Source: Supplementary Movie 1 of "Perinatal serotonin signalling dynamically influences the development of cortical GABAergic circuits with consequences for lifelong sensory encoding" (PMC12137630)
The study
The authors image serotonin and neuronal activity in the whisker area of the somatosensory cortex (S1BF) of mouse pups, and test what losing the serotonin transporter (SERT), or blocking it with the antidepressant fluoxetine, does there.

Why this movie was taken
It is an example of the serotonin imaging. It shows layer 2/3 of S1BF in a postnatal day 8 SERT knockout pup, at an age when incoming thalamic fibres normally carry SERT for a limited time. The virally delivered sensor g5-HT3.0 fluoresces more when it binds serotonin. It was imaged by two-photon microscopy through a cranial window, about 150 µm deep. The single panel is a stimulus-triggered average of the fluorescence change (ΔF/F), shown in teal; no colour scale is visible. Imaging was at 30 Hz, played at real speed (1x). Sensor fields were 287 × 287 µm according to the methods. No clock, scale bar or stimulus mark is visible in the frames seen.

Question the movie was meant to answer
Does the serotonin signal change around whisker stimulation in this pup and, if so, when and where in the field?

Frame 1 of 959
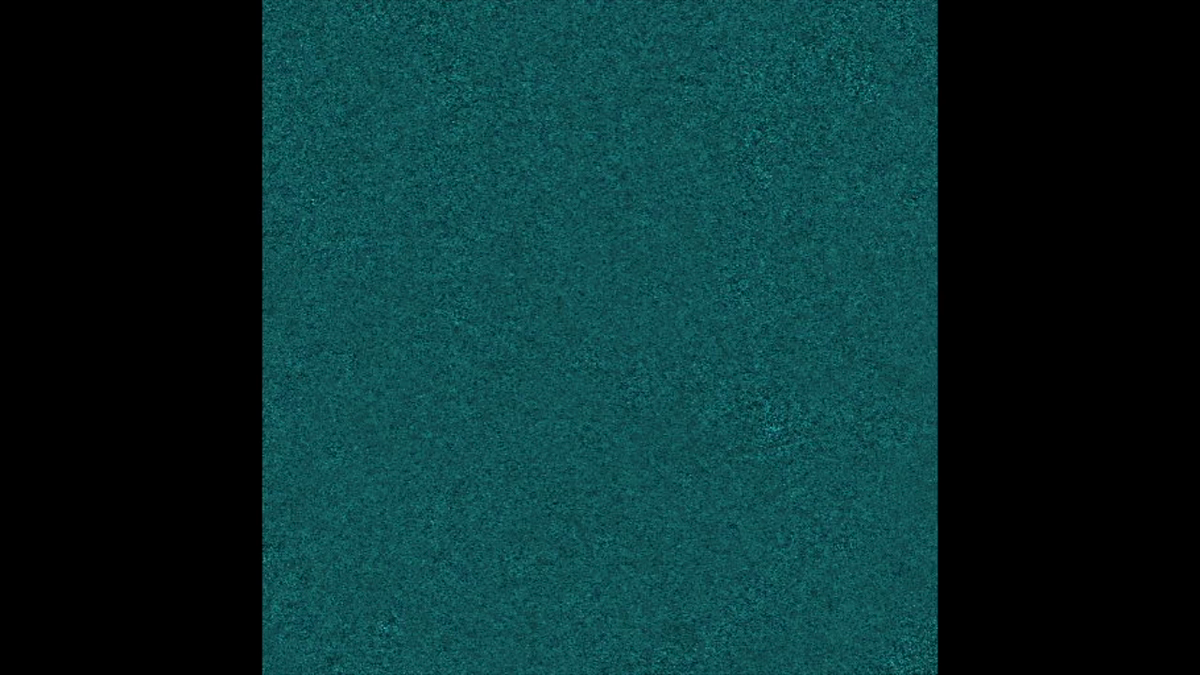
Layer 2/3 of this pup's whisker cortex shows no organised serotonin signal in this opening frame: the sensor's ΔF/F is nearly even across the field, with no cell, fibre or barrel-sized patch standing out. A few patches of coarser speckle are probably noise where baseline fluorescence is low or uneven, rather than local release. The frame is probably a pre-stimulus baseline, though nothing marks the stimulus. Because ΔF/F shows only change, an even field could still hide high resting serotonin.

From other work, serotonin reaches this cortex through axons of raphe neurons, which release it largely into the extracellular space, where it diffuses to receptors on nearby cells. Whisker input arrives separately, through glutamatergic thalamic axons that target mainly layer 4, which excites layer 2/3. In the first postnatal days these thalamic axons also carry SERT, so they take up serotonin they do not make. This knockout lacks that uptake as well as SERT on the raphe axons, so released serotonin should be cleared more slowly, by diffusion and lower-affinity transporters.

The sensor, a receptor-based protein on the cell surface, brightens as extracellular serotonin binds. The experiment asks whether whisker stimulation changes that serotonin, and whether any change is local or field-wide.

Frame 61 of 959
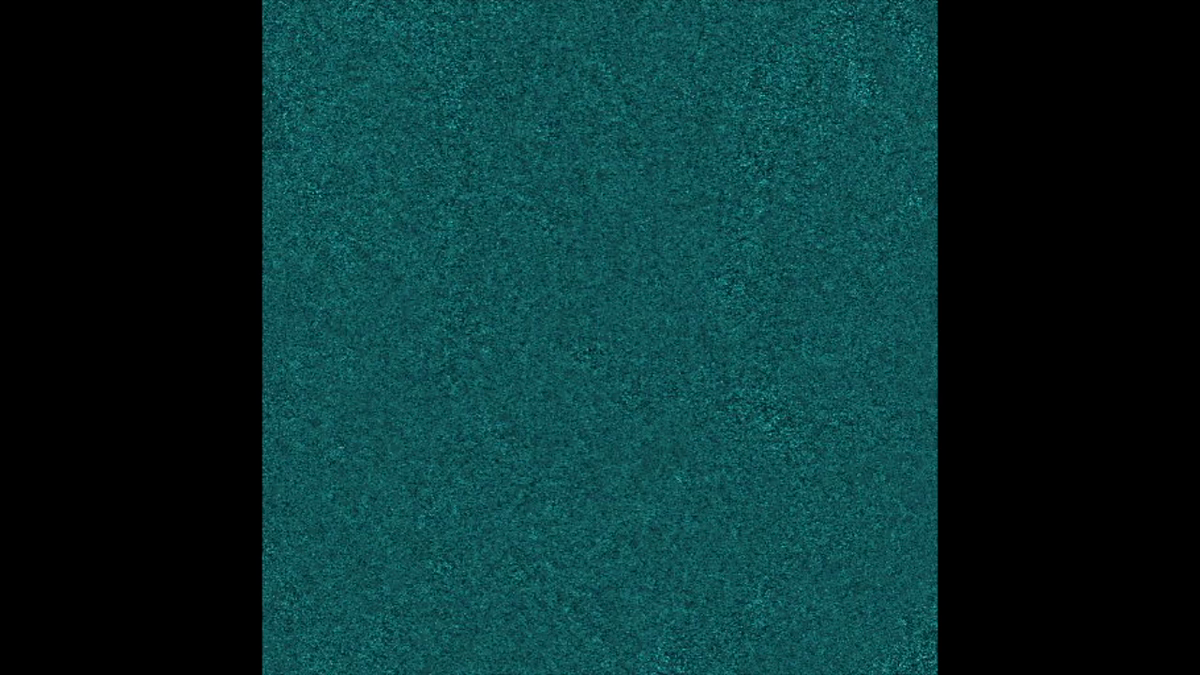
Extracellular serotonin in layer 2/3 shows no change over these two seconds: the sensor's ΔF/F stays flat, and no cell, fibre or barrel-sized patch brightens and stays bright. Part of this flatness is probably built in. In the last image the speckle becomes coarser everywhere in a single step, with a very small lift in overall level, which is what ΔF/F does when the images used as its reference end. These first two seconds are therefore probably the baseline against which everything else is measured.

The coarse patches flicker in the same places throughout, which supports the earlier reading that they mark tissue with low baseline fluorescence, perhaps vessels or sparsely expressing neuropil. Released serotonin that SERT cannot remove would be expected to linger and spread, rather than flicker in fixed spots.

A steady release from raphe axons matched by clearance, or fluctuations that are not time-locked and average out across trials, would both look like this. The frames cannot separate these.

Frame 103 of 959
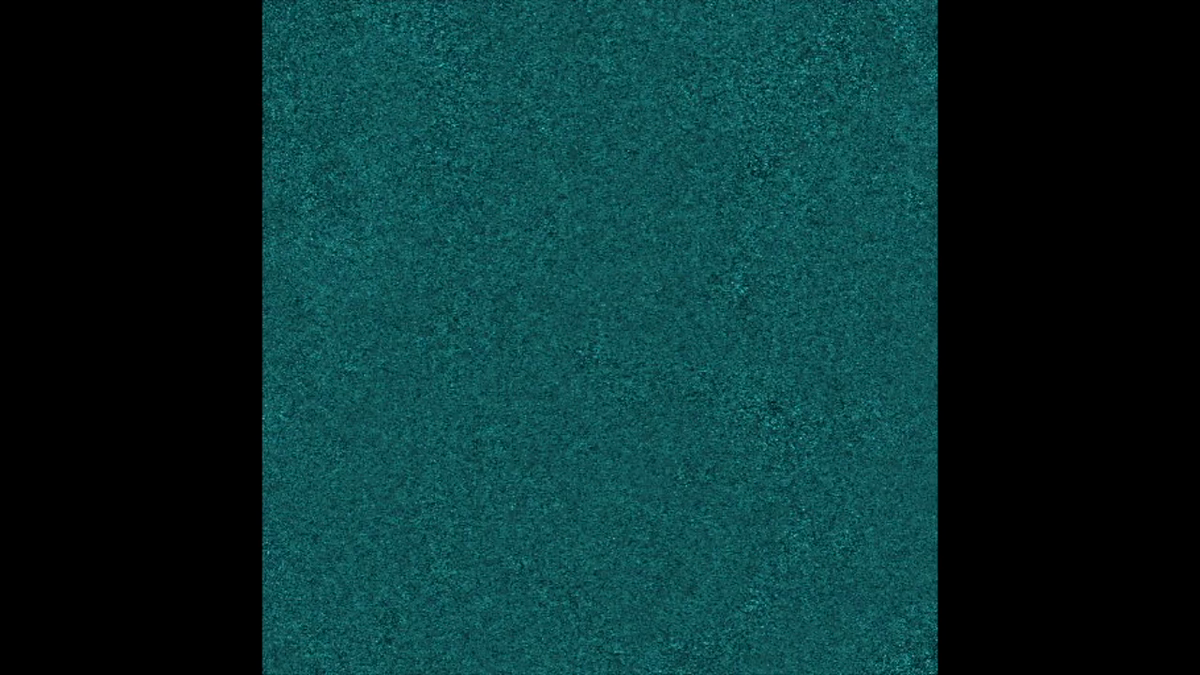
Extracellular serotonin in layer 2/3 still shows no clear change across most of the field over this roughly 1.4 s interval: the sensor's ΔF/F stays level, and no cell or barrel-sized patch brightens beyond the noise. The coarse speckle patches remain in the same places, as expected if they mark tissue with weak baseline fluorescence.

The exception is the neuropil near one lateral edge, where a faint, smooth haze some 40 µm across appears within the first third of a second or so and then holds. Single images hide it in speckle, but averaged over its area it stays above its surroundings in every image. It could be a local pool of serotonin, which should linger without SERT to clear it, or a slow baseline drift or slight tissue shift that showed up as soon as the probable reference period ended.

Nothing yet marks the stimulus. If the whiskers have not been stimulated, this haze is spontaneous or artefactual.

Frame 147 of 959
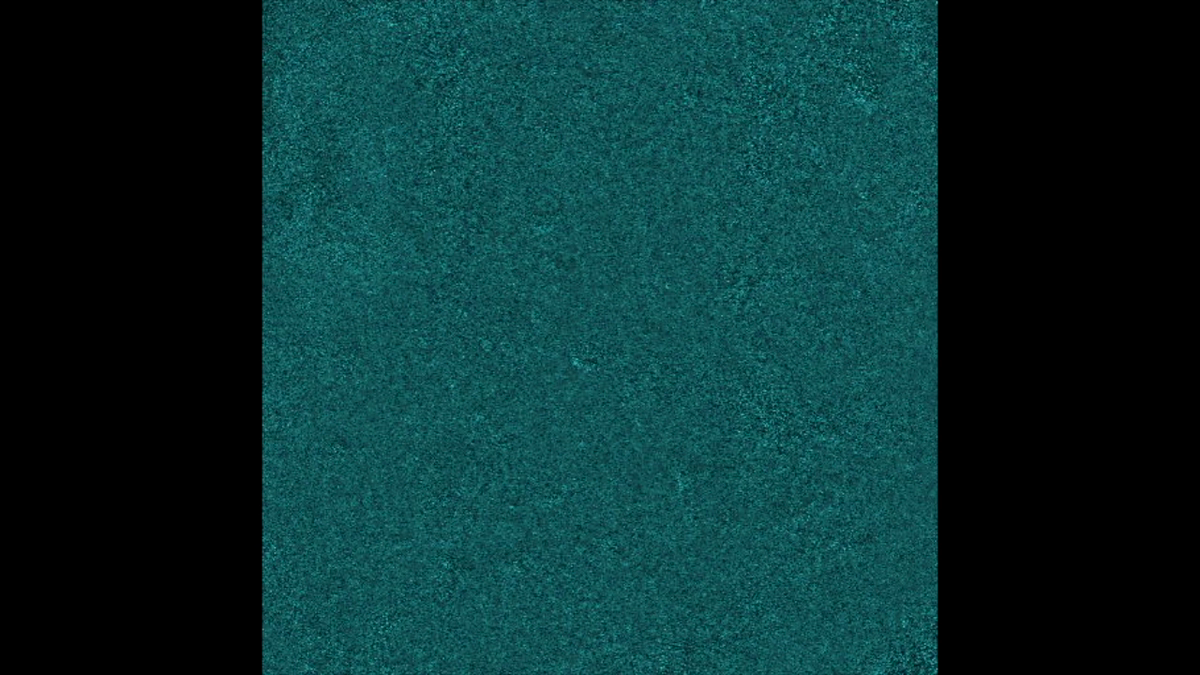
Extracellular serotonin in layer 2/3 still shows no clear field-wide or barrel-sized rise over this roughly 1.5 s. The sensor's ΔF/F stays level across most of the neuropil. The haze near the lateral edge persists through the interval and strengthens very slightly, although its grain changes from image to image. Slow accumulation where SERT is missing would do this, but so would a slow drift.

In the last half second or so, a few very small spots brighten slightly, one near the centre and one near a corner. Release from single raphe axon varicosities could look this local, but the spots lie where the speckle is coarse, meaning tissue poor in sensor, and the central one has a dark rim. A small tissue shift that brings brighter neuropil into such a sensor-poor gap is therefore more likely. Serotonin that escapes uptake should spread outward from such spots, and no spread is visible so far.

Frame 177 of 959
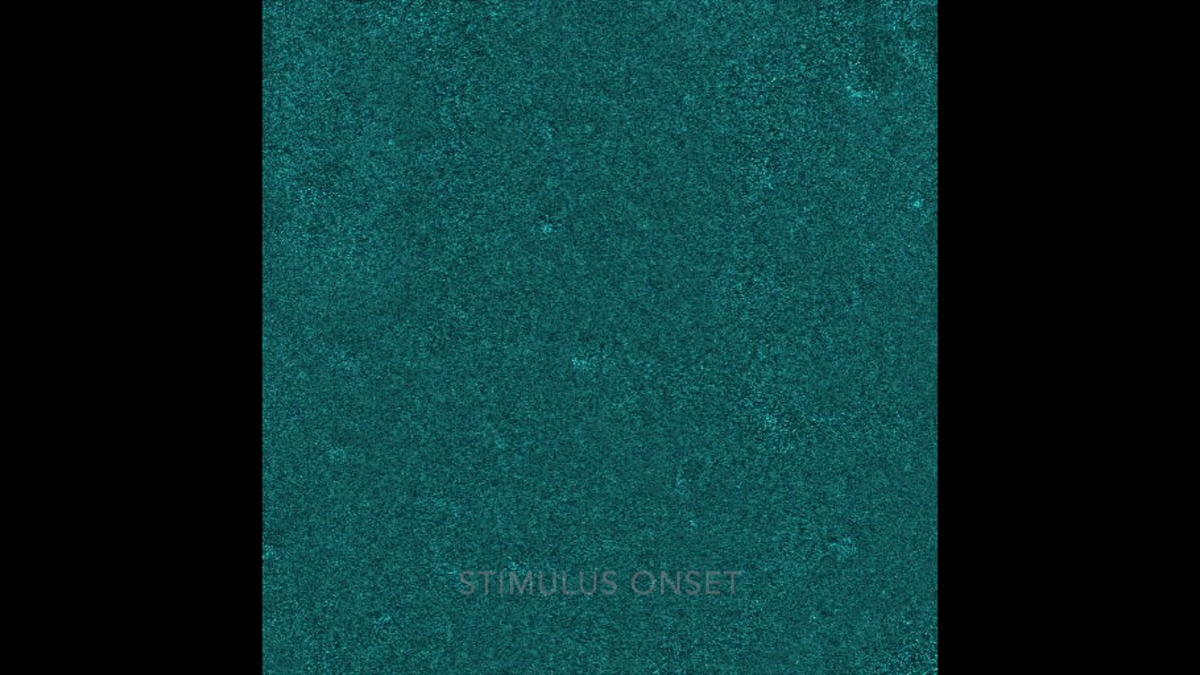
Extracellular serotonin in layer 2/3 is still near its starting level as the whisker stimulus begins. The "stimulus onset" label now appears, so the roughly six seconds before it were pre-stimulus, and the earlier haze and spots were not whisker responses.

Over the last second before the label, several scattered spots about the size of a cell body or smaller brighten together, and the one near the centre persists. They could be sites of local release, but they appear before the label, they sit on tissue poor in sensor, such as cell bodies or vessels cut across, and many carry a faint dark margin. The surrounding neuropil does not rise. Slight tissue movement left in the average therefore remains more likely.

The haze near the lateral edge is also present at onset. Both are part of the reference for judging a response: a stimulus-locked serotonin rise should now lift the neuropil and, without SERT, probably decay slowly.

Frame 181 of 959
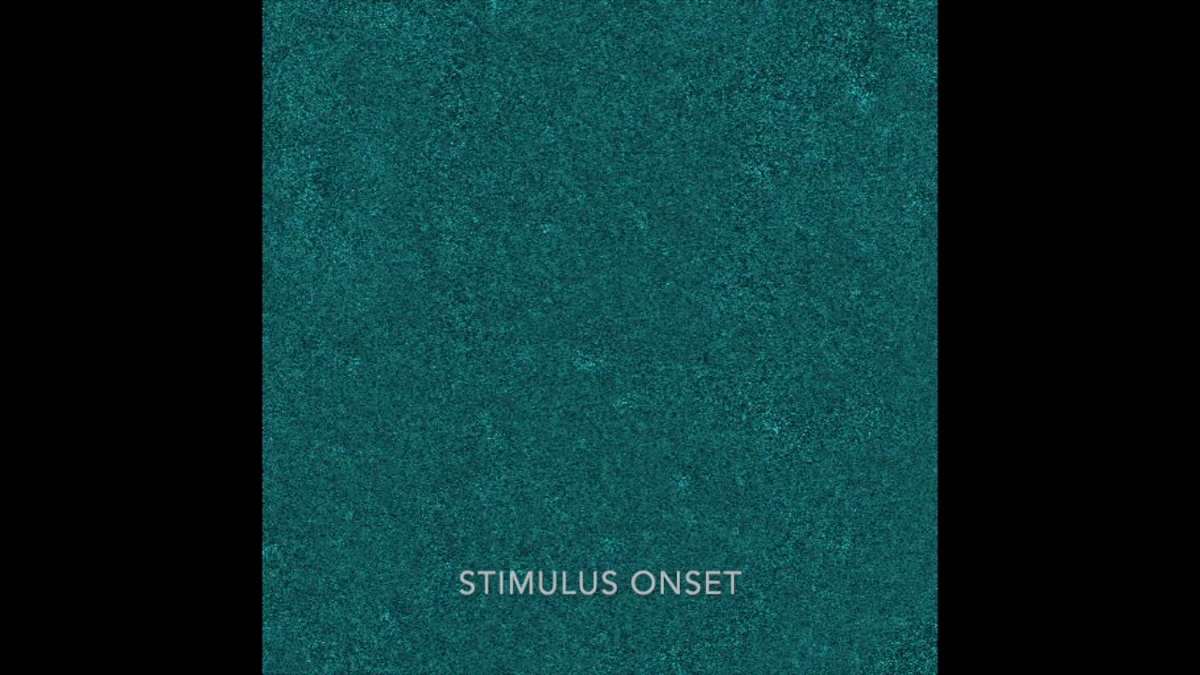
Extracellular serotonin in layer 2/3 has not risen visibly just after stimulus onset: the sensor's ΔF/F in the neuropil stays near its pre-stimulus level, with no barrel-sized patch or field-wide lift. Only one new image, about a third of a second, has followed the label's appearance.

In that image the bright spot near a lateral edge fades, others weaken, and a few appear near the centre. The sensor takes over a second to dim after serotonin leaves (decay about 1.4 s; PMC12252544), and without SERT serotonin should not vanish that fast, so this turnover further favours noise or slight tissue movement.

An early lack of response is not surprising. From other work, whisker input reaches the cortex within tens of milliseconds, and this sensor can rise in about a quarter of a second (PMC12252544), but serotonin release and accumulation are generally slower. The next seconds are the real test.

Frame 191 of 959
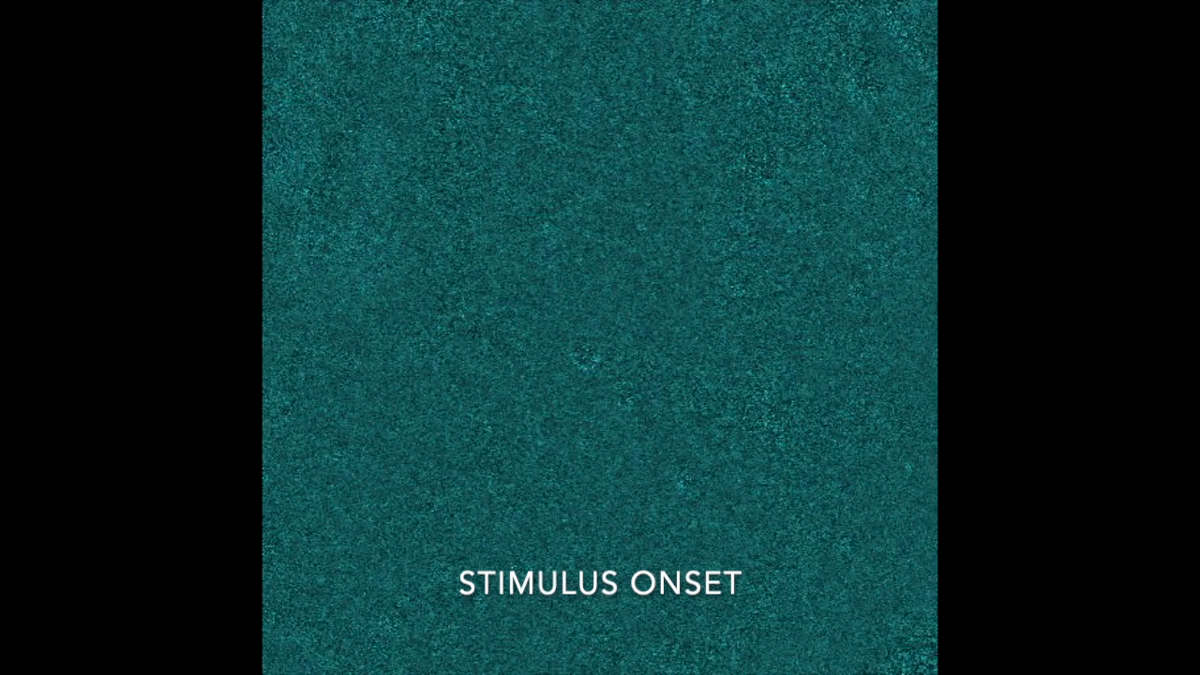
Extracellular serotonin in layer 2/3 still shows no rise about half a second after stimulus onset: the sensor's ΔF/F in the neuropil stays near its pre-stimulus level, with no barrel-sized patch or field-wide lift. Whisker-driven glutamatergic input has probably reached layer 2/3 already, but this sensor would not report it directly.

Most small spots fade together in this step, while the central one becomes a broken ring about 12 µm across, close to the size of a cell body. The ring outlines a gap poor in sensor, so it probably marks the edge of a cell body or small vessel against brighter neuropil. Its mixed bright and dark rim, without any lift in the surroundings, fits slight tissue movement or noise better than serotonin spreading from a release site.

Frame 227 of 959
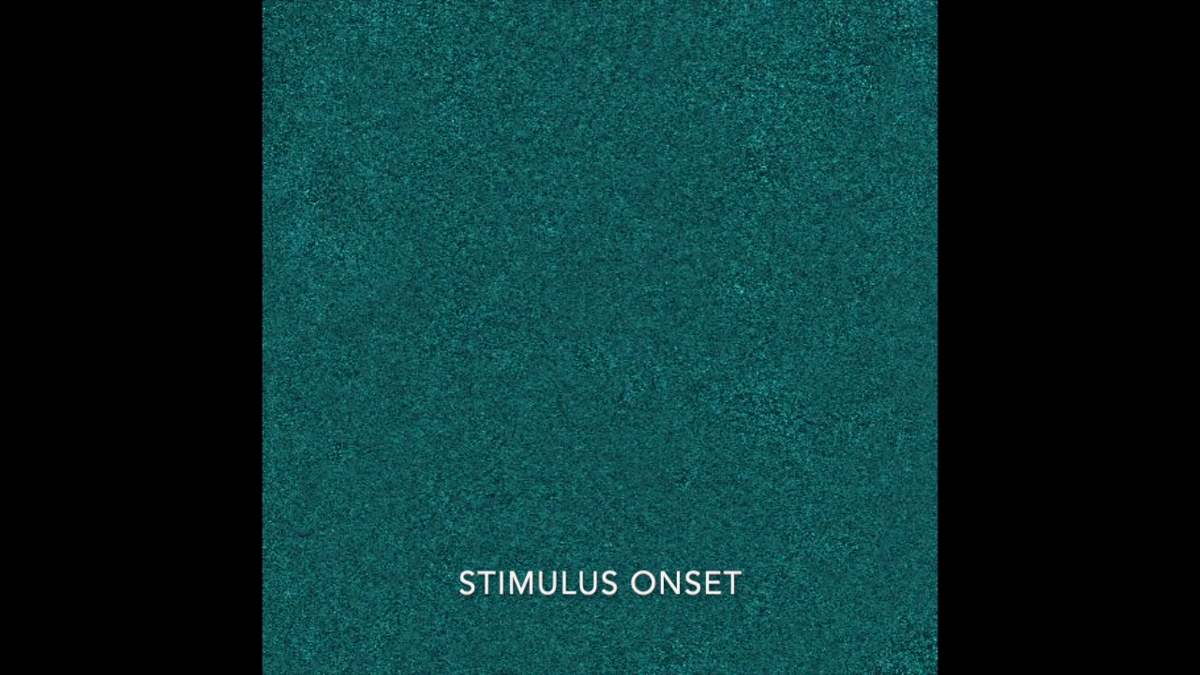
Extracellular serotonin in layer 2/3 has still not risen detectably about 1.7 s after the stimulus: the sensor's ΔF/F in the neuropil stays near its pre-stimulus level, with no barrel-sized patch or field-wide lift. The haze near the lateral edge persists but eases slightly.

The clearest change is that the small spots present at onset nearly vanish together by about a second after it, including the central ring. This is much like tissue settling back to the position it held during baseline, which would erase bright edges everywhere at once; serotonin bound at separate sites would be expected to fade more gradually, especially without SERT.

This delay is long enough for the sensor to report a prompt rise, so the flat neuropil argues against a large, fast serotonin surge. It does not rule out a slower response or a small one. In adult whisker cortex, changes in blood flow also dip the fluorescence about a second after stimulation, in sensor and in plain GFP alike (PMC10853926), but the neuropil shows no obvious dip here.

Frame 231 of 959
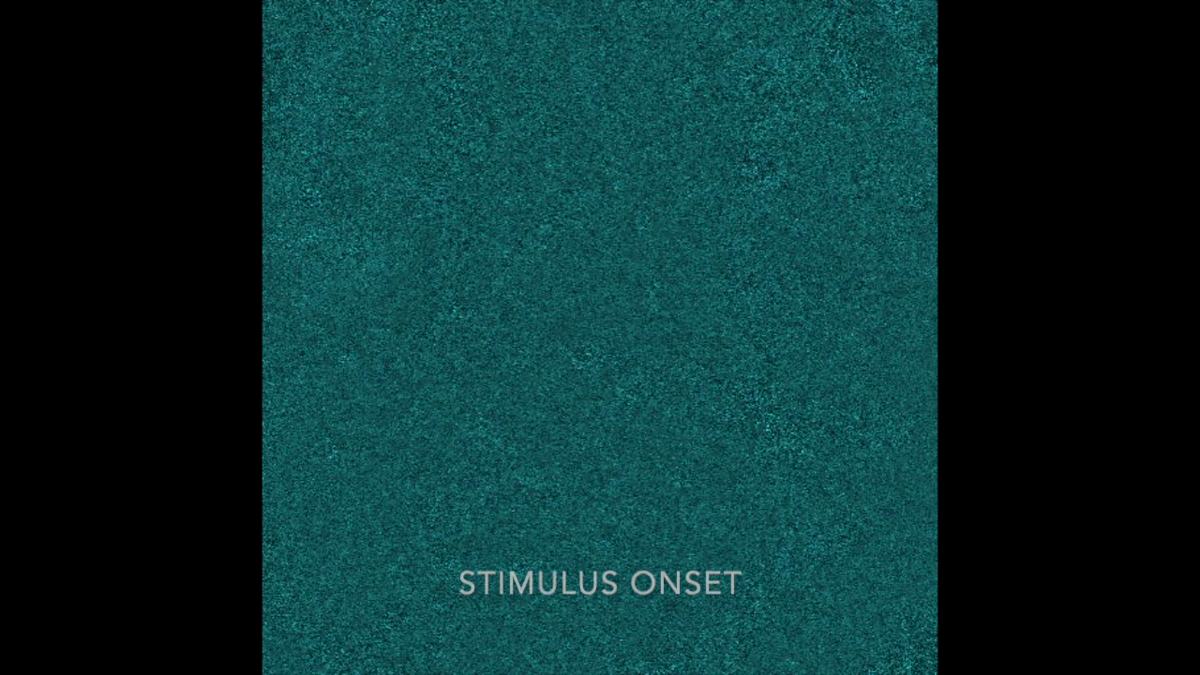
Extracellular serotonin in layer 2/3 still shows no detectable response about 1.8 s after the stimulus: in the one new image, the sensor's ΔF/F in the neuropil remains near its earlier level, with no barrel-sized patch or field-wide lift. The haze near the lateral edge is slightly stronger again, but it stays within the range it showed before the stimulus, so it cannot yet be read as serotonin building up. A few of the small spots begin to return faintly at sites where they stood before.

The label is starting to fade, which marks the end of the onset caption and not necessarily the end of whisker stimulation. A slow, diffuse rise remains possible, since serotonin released by raphe axons should accumulate over seconds where SERT is missing, and the haze is worth following if it keeps growing.

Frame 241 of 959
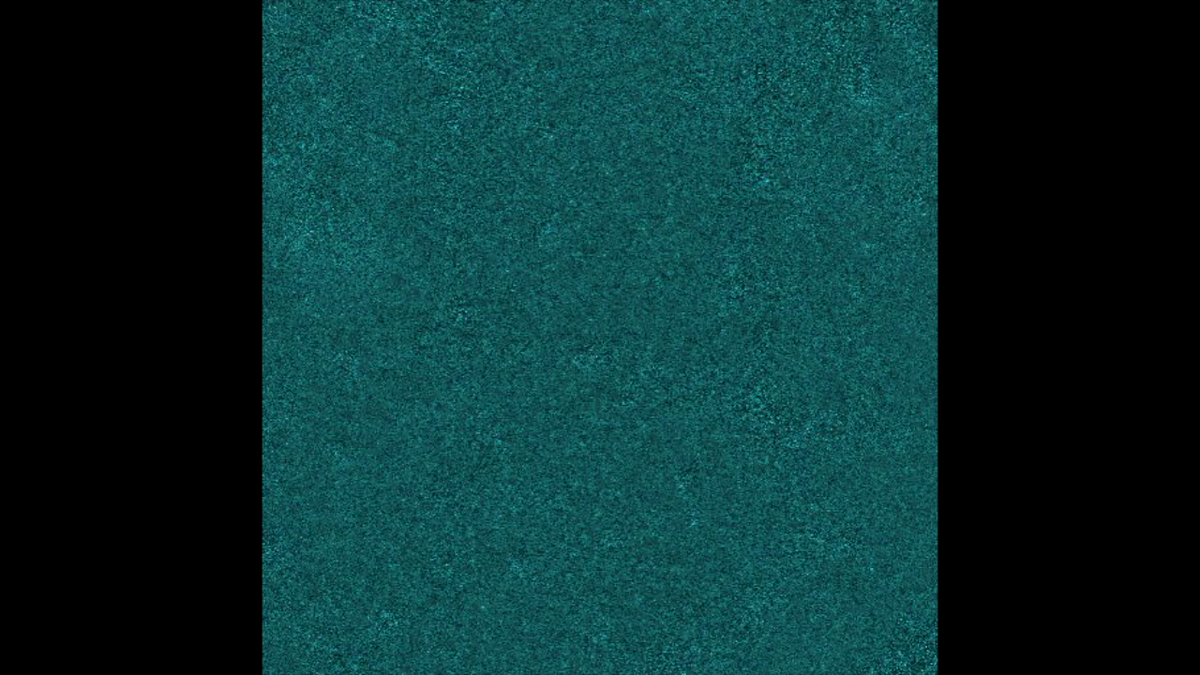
Extracellular serotonin in layer 2/3 still shows no detectable general response about two seconds after the stimulus. As the onset label disappears, one new image brings a slightly grainier field with no barrel-sized patch or general lift.

The haze in the neuropil near the lateral edge is slightly stronger, but one image does not separate it from its pre-stimulus range. The weak spot near the centre is back in place, and other spots strengthen a little at sites used before, so they mark fixed structures. Because these sites are poor in sensor and their surroundings do not brighten, a slight shift of cell bodies or vessels against the neuropil explains them better than release.

Two seconds is ample for the sensor itself to respond, so any serotonin rise so far is small, local or still building.

